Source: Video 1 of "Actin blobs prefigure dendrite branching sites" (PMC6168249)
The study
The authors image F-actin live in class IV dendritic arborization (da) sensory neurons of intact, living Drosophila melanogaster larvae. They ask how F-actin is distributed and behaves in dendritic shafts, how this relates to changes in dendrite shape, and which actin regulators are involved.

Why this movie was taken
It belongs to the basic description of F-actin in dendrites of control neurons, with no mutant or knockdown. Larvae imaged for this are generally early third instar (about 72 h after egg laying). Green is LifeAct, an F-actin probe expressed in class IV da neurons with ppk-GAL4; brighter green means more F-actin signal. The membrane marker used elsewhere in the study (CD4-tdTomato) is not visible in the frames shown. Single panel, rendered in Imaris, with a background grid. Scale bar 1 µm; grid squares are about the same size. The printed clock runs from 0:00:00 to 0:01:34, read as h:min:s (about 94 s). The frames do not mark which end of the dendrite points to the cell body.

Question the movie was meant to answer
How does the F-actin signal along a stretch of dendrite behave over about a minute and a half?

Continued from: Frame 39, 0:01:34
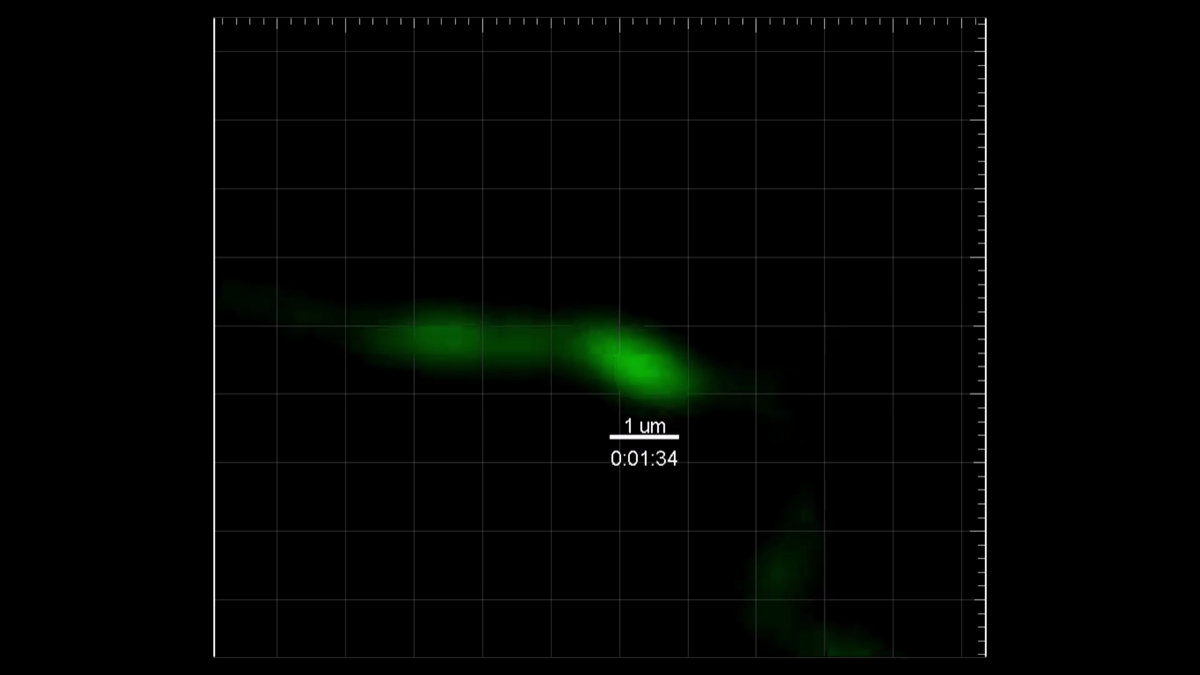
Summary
The class IV da neuron maintains a changing, uneven F-actin distribution inside its dendrite, which LifeAct reports as bright domains joined by weaker stretches. At 0:00 the shaft held two domains about 2.5 µm apart. The larger one travelled toward its neighbour at roughly 2 µm/min, with pauses, and the gap narrowed to about 1.4 µm by 0:34. From 0:37 the two formed one continuous zone, and by 0:58 its densest part lay where the smaller domain's rear had been, nearly 2 µm from the large domain's start. The bend and flanking shaft shifted only a few tenths of a micrometre.

The domain then stalled at the curve and stayed bright until 1:34. Behind it, a much weaker pool travelled the same way between 0:40 and 0:52 at nearly 5 µm/min and blended into a trailing domain. That domain advanced briefly up to 1:04, brightened in place by 1:20, then dimmed. Assembly at the front with severing behind could produce this movement, but filament transport, for example by myosin, is also possible.

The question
The F-actin signal is not fixed: it forms discrete domains that move along the dendrite, merge, stall, brighten and fade within about 90 s. The movie answers this descriptive question clearly for this stretch. The frames at 0:00, 0:21 and 0:58 show the travel and merging; those at 0:58, 1:20 and 1:34 show the stall and the trailing domain's rise and fall.

It answers only partly beyond that. One dendrite cannot show how common this is, the direction relative to the cell body is unknown, and LifeAct does not separate turnover from transport. Without a membrane signal, focus and shaft thickness remain partial confounds.

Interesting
1. The domain stops at the curve, just short of a faint fork that is probably an existing branch point. A narrowing, adhesion site or loss of nucleators could set this limit. In other recordings, a stalled patch is more likely to be followed by a new branch, and patches appear nearly 2 min before branching on average (PMC8534399). No new branch is evident here, but the movie is too short to rule one out. Confidence: moderate that it stalls, low on cause. Test: longer imaging of many domains with a membrane marker and tagged nucleators.

2. The merged domain's peak ends about half again as bright as either starting peak. Yet the total LifeAct signal in the stretch that held both domains stays nearly constant until 0:46 and then rises only about a fifth. Pooling of existing filaments could therefore account for much of the gain, with some new assembly. Confidence: moderate, since focus could contribute. Test: measure LifeAct relative to a membrane marker in volumes, and photoactivate actin before merging.

3. Successive F-actin pools move the same way along the shaft, the later one much weaker and faster. This suggests repeated pulses from farther along the dendrite rather than one isolated event. The trailing domain's later brightening has no matching loss beside it, so local assembly probably adds to what arrives. Confidence: moderate that the weak pool moves, low that pulses recur. Test: longer kymographs over a longer stretch, with Arp2/3, formin or cofilin knockdown.

